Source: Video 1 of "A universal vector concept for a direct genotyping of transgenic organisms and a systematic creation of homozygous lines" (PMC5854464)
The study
The authors build a Cre-Lox vector with two eye-colour fluorescent markers, so that the genotype of transgenic animals can be read by eye, and test it in the red flour beetle Tribolium castaneum. They also make lines carrying fluorescent reporters for live imaging.

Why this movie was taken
It is long-term imaging of one such line, AGOC{Zen1'#O(LA)-mEmerald} #2, homozygous for the mCherry eye marker (mC/mC). The zerknüllt 1 promoter drives Lifeact-mEmerald, which labels filamentous actin; the signal is shown in greyscale. One living embryo, collected over 1 h and kept 15 h at 25°C before about 1 h of preparation, is filmed by light-sheet microscopy from four sides. Panels, left to right: 0° (ventral), 90° (lateral), 180° (dorsal), 270° (lateral). ZP means Z maximum projection with image processing. One time point every 30 min, 00:00 to 24:00 h (printed clock); the file repeats each time point over several frames. Scale bar 100 µm.

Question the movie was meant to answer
Where is labelled actin seen on each side of the embryo, and how do its pattern and the labelled cells change over a day of development?

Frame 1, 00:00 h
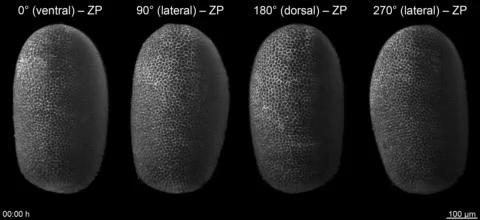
A *Tribolium* egg at this age is a blastoderm, a single epithelial sheet wrapped around the yolk, and its cells are dividing into two fates. In this beetle, zen1 is known to act in the anterior-dorsal cap and specify the serosa, an extraembryonic epithelium that later protects the egg. The remaining blastoderm forms the germ rudiment, meaning the embryo proper and amnion. Normally, serosa cells stop dividing, become polyploid, flatten and spread over the embryo as it condenses and folds inward, until the serosal window closes ventrally. Here the zen1 promoter drives Lifeact-mEmerald, so brightness reflects both promoter activity and cortical F-actin. The movie asks which cells carry that actin and how they reshape over a day.

At the start the sheet still covers the whole egg and no fold or window is visible. Actin outlines cells as a polygonal mesh, as expected of cortical filaments at cell borders. Anterior and dorsal cells are brighter and have wider outlines, reaching farther back dorsally, while posterior-ventral cells look smaller and dimmer. This fits presumptive serosa beginning to differentiate, probably just before gastrulation movements. The dim, blurred flank recurs on the same side of every view, so it reflects uneven illumination or focus rather than missing expression.

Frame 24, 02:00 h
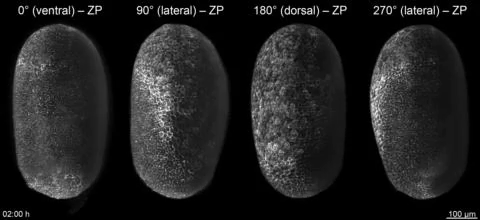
Gastrulation is under way: the presumptive serosa is flattening and spreading while the germ rudiment condenses, supporting the earlier staging. Anterior and dorsal cells have lost their crisp polygonal mesh and become broad, uneven patches, probably because flattening thins their cell borders and spreads actin across wide surfaces. The serosa thus covers more area by enlarging its cells, without needing more of them.

The strongest Lifeact signal lies in a belt several cells wide between the large serosal cells and the small, tightly packed germ-rudiment cells. Its dorsal part shifts steadily from mid-egg to near the posterior pole, while the flanks sharpen into an oblique border. Belt cells may express more reporter or assemble more cortical actin; brightness alone cannot separate these. The belt is too broad to be called an actin cable.

At the ventral-posterior pole, signal rises and a small ring-like outline appears by 02:00, perhaps the start of posterior infolding, though no open fold is resolved. The ventral side otherwise stays dim and shows no serosal window rim yet.

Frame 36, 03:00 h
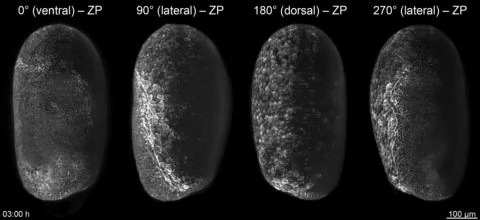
The serosal edge is becoming mechanically organised as it sweeps over the flanks toward the ventral side and posterior pole. Along the posterior flank, the broad Lifeact belt first aligns into parallel strands, then narrows by 03:00 into a nearly continuous line between large serosal cells and the small-celled germ rudiment. On the opposite flank, border cells are stretched along the edge.

A cable may now be assembling within the broad belt. Other work finds actomyosin enriched at this *Tribolium* boundary from early in spreading, maturing into a contractile cable (PMC7645651). The embryo's outline is dented at 03:00 where the line rounds the posterior, as a tight edge or a fold would do. A fold crest seen edge-on could also brighten the line, and Lifeact does not report tension.

Dorsally, large serosal cells now reach almost to the posterior pole. Ventrally, a faint arc marks the anterior and one side of the germ rudiment, probably the early rim of the serosal window, still wide open. The posterior ring has given way to a brighter zone that spreads forward and ends in a slanted, notched front. This is probably the first sign of posterior folding, although no lip is raised yet.

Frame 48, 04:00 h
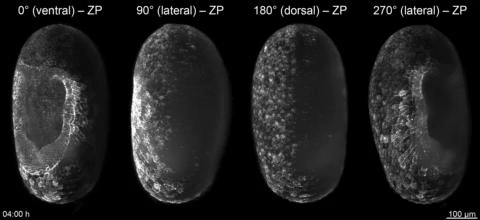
The serosal window has formed and is closing: the extraembryonic tissue is now folding over the embryo. At 03:30 a crescent-shaped crest rises on the posterior ventral side, most likely the posterior amniotic fold, and by 04:00 it has advanced anteriorly as a V-shaped lip. The serosal edge rounds the posterior pole in the same hour, bringing large, bright serosal cells onto the ventral surface and carrying the flank boundary out of lateral view.

A small-celled band now separates the actin-rich serosal edge from the inner lip. It sits where presumptive amnion is expected, although cell tracking elsewhere shows that most cells once called amnion become dorsal embryo, with true amnion coming largely from a small dorsal domain and a narrow strip beside the serosa (PMC6047830). The bright line and the fold crest are distinct here, which favours a cable over a crest seen edge-on. Serosal cells beside part of the ventral edge look stretched toward the window, as pulling would produce, though tension is not measured. The germ rudiment inside stays dim, consistent with low zen1 activity and a deeper position.

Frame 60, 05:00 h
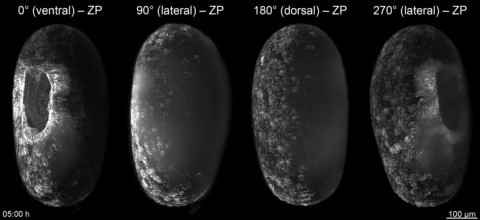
The serosal window is closing quickly and unevenly. Its posterior rim advances roughly 100 µm anteriorly in this hour and both flanks converge toward the ventral midline, while the anterior rim barely moves. The wide opening has become a narrow oval, and large serosal cells now cover the posterior ventral surface that was germ rudiment and fold at 04:00.

The small-celled band between the actin-rich serosal edge and the inner lip narrows steadily, probably because presumptive amnion rolls inward beneath the serosa; shrinkage of its cells could contribute. Lifeact now forms a nearly continuous bright ring, with serosal cells along one flank elongated toward it. A contracting cable would explain both, but crowding of cell borders would also brighten the rim. In other *Tribolium* work, cells leave this edge by rearranging, allowing it to shorten; individual exits are not resolved here.

Faint lengthwise streaks appear in the exposed germ rudiment, perhaps folding as it condenses. The dorsal serosa changes little, so the strongest remodelling is at the rim.

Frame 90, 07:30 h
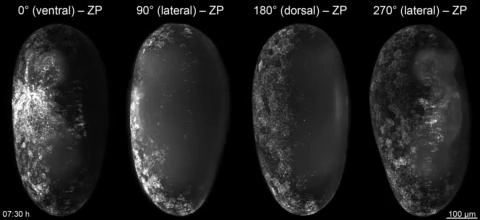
The serosa finishes enclosing the embryo: its window shrinks from about 195 µm long at 05:00 to 75 µm at 06:30, and nothing is visible by 07:30. It loses 30–50 µm per half hour. The anterior rim, nearly still before 05:30, now moves backward while the posterior rim keeps advancing, so the opening shrinks like a purse string. By 05:30 the inner lip has disappeared behind a single serosal edge, suggesting that the tissue inside it has rolled underneath. The embryo's posterior end meanwhile extends by about 30 µm. Other work describes this as the reversal of an earlier retraction from the posterior pole (PMC13569860).

Lifeact ends in a bright star of strands converging on the closure point, with finely meshed cells around it. Serosal cells drawn toward a contracting edge would look like this, though crowding and overlap also add signal. Final sealing, and separation of serosa from amnion, are not resolved.

A rounded, finely meshed lobe stays anterior to the closure, probably a head lobe seen through its coverings. Bright, streaked spots appear along both flanks of the germband by 06:30–07:00. They could be moving extraembryonic cells at the germband margin, but their identity is uncertain. Dorsal serosa changes little.

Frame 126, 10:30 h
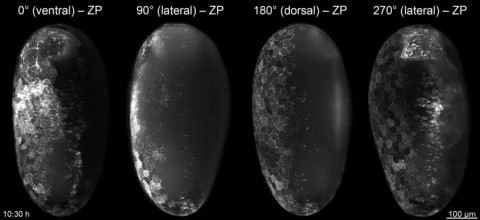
With its window gone, the serosa settles into a stable covering while the embryo beneath starts to lengthen. Lifeact strands converging on the closure point fade between 08:00 and 09:00, as expected if the cable disassembles after sealing. Just anterior to it, large polygonal serosal cells with bright corners become clear. Dorsal serosal cells also regain crisp outlines, first anteriorly, as cortical actin probably gathers again at borders once spreading ends. Neighbours differ in brightness, suggesting unequal expression or actin content.

The rounded lobe shifts about 75 µm toward the anterior pole, mostly after 08:30, independently of the closure site. At the other end a deep, blurred, rounded mass creeps about 50 µm toward the posterior pole; it is probably the hind end of the germband, sunk in yolk. The two ends moving apart suggests early germband extension. From about 10:00 the lobe has a squared outline, and it suddenly looks sharp and bright at 10:30, probably because it has reached the egg surface; expression need not have risen.

The finely meshed ventral patch outlasts the star, so rim crowding alone cannot explain it; underlying tissue, perhaps amnion, may contribute. The flank spots spread backward beside the deep mass and come close to the posterior pole by 10:30. They may mark the germband margin, but remain unidentified.

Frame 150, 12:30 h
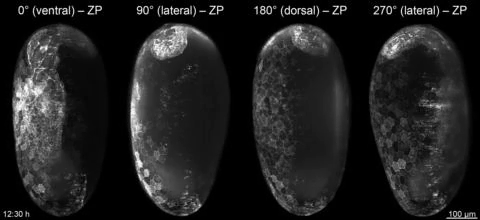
The embryo's anterior end is now sliding over the anterior pole onto the dorsal side beneath a serosa that stays largely in place. The finely meshed lobe recedes from the ventral surface, while bright lobes round the anterior shoulder in both lateral views, mostly between 11:00 and 12:00, and one enters the dorsal view at 12:00. Dorsal displacement on both flanks favours paired head lobes, probably carried by an elongating germband that outgrows the ventral side. The deep, blurred mass, probably the germband's hind end, lies close to the posterior pole at the same time, so the whole embryo has not simply slid forward.

The sharp brightening partly reflects the lobe entering view, so it need not mean new zen1 promoter activity. In other work zen1 transcript is no longer detected once the membranes enclose the embryo (PMC7536231), so reporter made earlier could supply the signal.

Ventrally, the fine mesh gains a smooth curved margin, perhaps the germband or amnion edge. Anterior to it, bright-cornered polygons give way to looping strands, suggesting stretched borders or folds. Dorsal serosal cells keep their polygonal outlines. The flank spots now gather around the posterior mass on one side, and still lack a clear identity.

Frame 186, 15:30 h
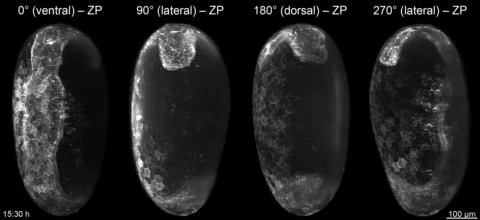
The germband is now long enough to bend around both poles. At 13:30 to 14:00 its hind end, until then a deep blur beside the posterior pole, comes to the surface as a finely textured lobe, and by 15:30 it reaches about 125 µm up the dorsal side with a defined front edge. Meanwhile the head lobes creep only some 35 µm farther dorsally, much more slowly than before. Both ends are now dorsal, so the embryo is elongating and has not merely tilted within the yolk; other work shows that cell intercalation is the main driver in *Tribolium* (PMC6047830). Part of the tail's sudden appearance is probably its rise from deeper yolk.

Ventrally, the meshed area becomes one long band with a curved, waisted margin, probably the embryo's outline under its amnion. Serosal polygons lie across it, and bright serosal cells on the posterior flank hardly move, so embryo and cover remain mechanically uncoupled.

Bright spots run ahead of the tail dorsally until 14:00, then fade there, suggesting an association with the germband margin; their identity is still unknown.

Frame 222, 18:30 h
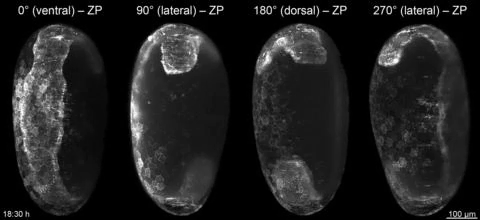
The germband keeps extending from its tail end in an uneven advance, while the head is almost stationary. On the dorsal side the tail front barely moves until 16:30, gains about 30 µm by 17:30, and another 20–25 µm by 18:30. It also becomes narrower and sharper-edged, consistent with continued convergent extension, although rising closer to the surface would sharpen it too. The head lobes add only 10–15 µm, within the frame-to-frame wobble at times.

Lifeact stands out as a more continuous line along both ventral margins and around the head lobes. On the ventral side the line keeps nearly the same brightness while the trunk inside it dims by about a sixth, so it gains contrast without clear new actin. This is probably where amnion meets the embryo's flank; actin enrichment or simply a folded sheet seen edge-on could produce it. Segments are not resolved.

Serosal cells keep their places, but their polygonal outlines lose about a fifth of their contrast, while the brightest posterior-flank cells dim little or not at all. Because zen1 transcript elsewhere is gone after the membranes close (PMC7536231), loss of earlier-made reporter, actin turnover or bleaching are likelier than a fresh fall in zen1 activity. The flank spots change position between time points and thin out by 18:30, suggesting motile cells or yolk-associated material; their identity stays open.

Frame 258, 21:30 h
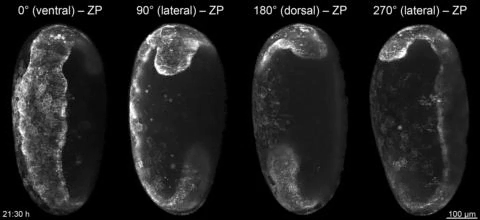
The germband is still extending, but slowly, while its outline is remodelled. Its tail creeps about 30 µm farther up the dorsal side in three hours and narrows near the pole from about 145 to 100 µm, while the head tip hardly moves. Slow convergent extension at the posterior would fit this lengthening with narrowing, although a shift in depth could add to the apparent advance.

The head lobe changes from square-cornered to rounded, and a notch deepens between it and the ventral trunk. Lifeact stays strongest along its rim, probably where amnion meets or folds around the head. The trunk looks broader posteriorly and its margins more scalloped, which could reflect segmental bulges or early limb buds, but neither is resolved.

Large serosal cells on the dorsal side and posterior flank keep dimming, leaving their polygons hard to see, while the embryo's margin stays about as bright as before. Loss of reporter made earlier, actin turnover or bleaching remain possible, but uniform bleaching would dim the margin too. Speckles appear around the tail base from about 20:00, and a few round spots drift slowly near the head. Their cell types are unknown.

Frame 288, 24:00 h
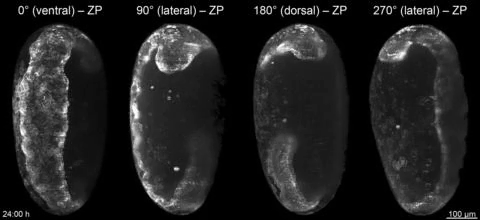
The germband keeps extending at its tail. On the dorsal side the tail gains roughly 35 µm over 2.5 h, close to its earlier slow rate, and narrows slightly, with Lifeact drawing lengthwise lines inside it. Continued convergent extension would fit, though a folded or shallower tail could add to this. The head lobe stays in place within frame-to-frame wobble, so growth remains one-sided.

The trunk margin carries repeated bright bulges about 80 µm apart, clearest in lateral profile by 24:00. They could be segmental bulges or early limb buds, but a similar spacing was already present hours earlier, and bright serosal cells lie over the same margin, so this is weak evidence and segments still cannot be counted.

The serosal outlines, already faint, fade little further, while the trunk inside the margin dims slightly and Lifeact persists along the embryo's rim. Labelling has thus shifted over the day from spreading serosa to the embryo's outline, probably amnion or the embryonic flank beneath it. Uniform bleaching cannot explain a steady rim beside faded serosa, so local reporter loss or actin remodelling probably contributes. Speckles around the tail base thin out only partly. A few round spots near the head persist with little drift, and one farther back brightens; their identity remains unknown.

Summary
A *Tribolium* blastoderm divides into serosa, which covers the egg, and a germ rudiment that forms embryo and amnion. At 00:00 Lifeact outlined cells all over the egg, with larger, brighter cells anterior-dorsally. By 02:00–03:00 these presumptive serosal cells had flattened and spread posteriorly, while an actin-rich boundary sharpened against the small-celled rudiment. The posterior fold rose at 03:30–04:00, and the serosal window shrank from about 195 µm long at 05:00 until none was visible at 07:30. Its bright, narrowing rim and stretched neighbouring cells fit a contracting actomyosin cable, known from other work (PMC7645651), but tension was not measured.

The serosa then stayed largely in place and regained polygonal outlines, while the germband moved independently beneath it. Its head lobes moved forward as a deep mass, probably its hind end, crept backward. The head lobes rounded the anterior pole at 11:00–12:00, and the tail surfaced dorsally from about 14:00. Both ends being dorsal indicates elongation, probably by the cell intercalation known in this beetle (PMC6047830). The head then nearly stopped, while the tail kept creeping forward and narrowing to 24:00.

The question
Partly answered. At 00:00 labelled actin outlines cells on every side, strongest anterior-dorsally. At 04:00 it marks large serosal cells dorsally and laterally and the window rim ventrally. At 10:30 it outlines dorsal and lateral serosal polygons and a finely meshed ventral patch. At 15:30 it covers the ventral germband, head lobes and dorsal tail; by 24:00 it is strongest along the embryo's rim while serosal outlines have faded. Labelled cells thus spread, enclose the embryo and become polygonal again. The movie cannot say whether the late-labelled layer is amnion, embryonic epithelium or both, or separate promoter activity from actin content and reporter persistence. In other work zen1 transcript is no longer detected after enclosure (PMC7536231), so late signal may be reporter made earlier. Uneven illumination or focus also hides part of each view.

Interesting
1. The window closes asymmetrically: its posterior rim leads while the anterior rim lags until about 05:30, after which both move. Other work suggests that anteroventral cells stuck to the eggshell's inner membrane bias this tissue flow (PMC13569860); regional tension could also contribute. The asymmetry is clear; the cause is a guess. Cutting that attachment, and laser cuts around the rim with a myosin reporter, would test it.

2. The ventral rim of the embryo keeps its brightness from 15:30 to 24:00, while serosal outlines lose over a third of their contrast. Uniform bleaching cannot explain the difference. Rim cells may keep reporter made earlier, express it themselves, or hold more actin. I am confident of the shift, less so that amnion contributes. Compare mEmerald transcripts with *zen1* transcripts and amnion markers, using optical sections.

3. Streaked spots line both flanks of the germband from 06:30–07:00, spread back around its hind end and thin out by 18:30. They could be motile cells or yolk-associated material; confidence in identity is low. Round spots like the later ones over the yolk also appear in two lines with a different promoter, so those need not depend on zen1. Faster imaging with nuclear and membrane markers would show whether they are cells, and lineage tracing their origin.

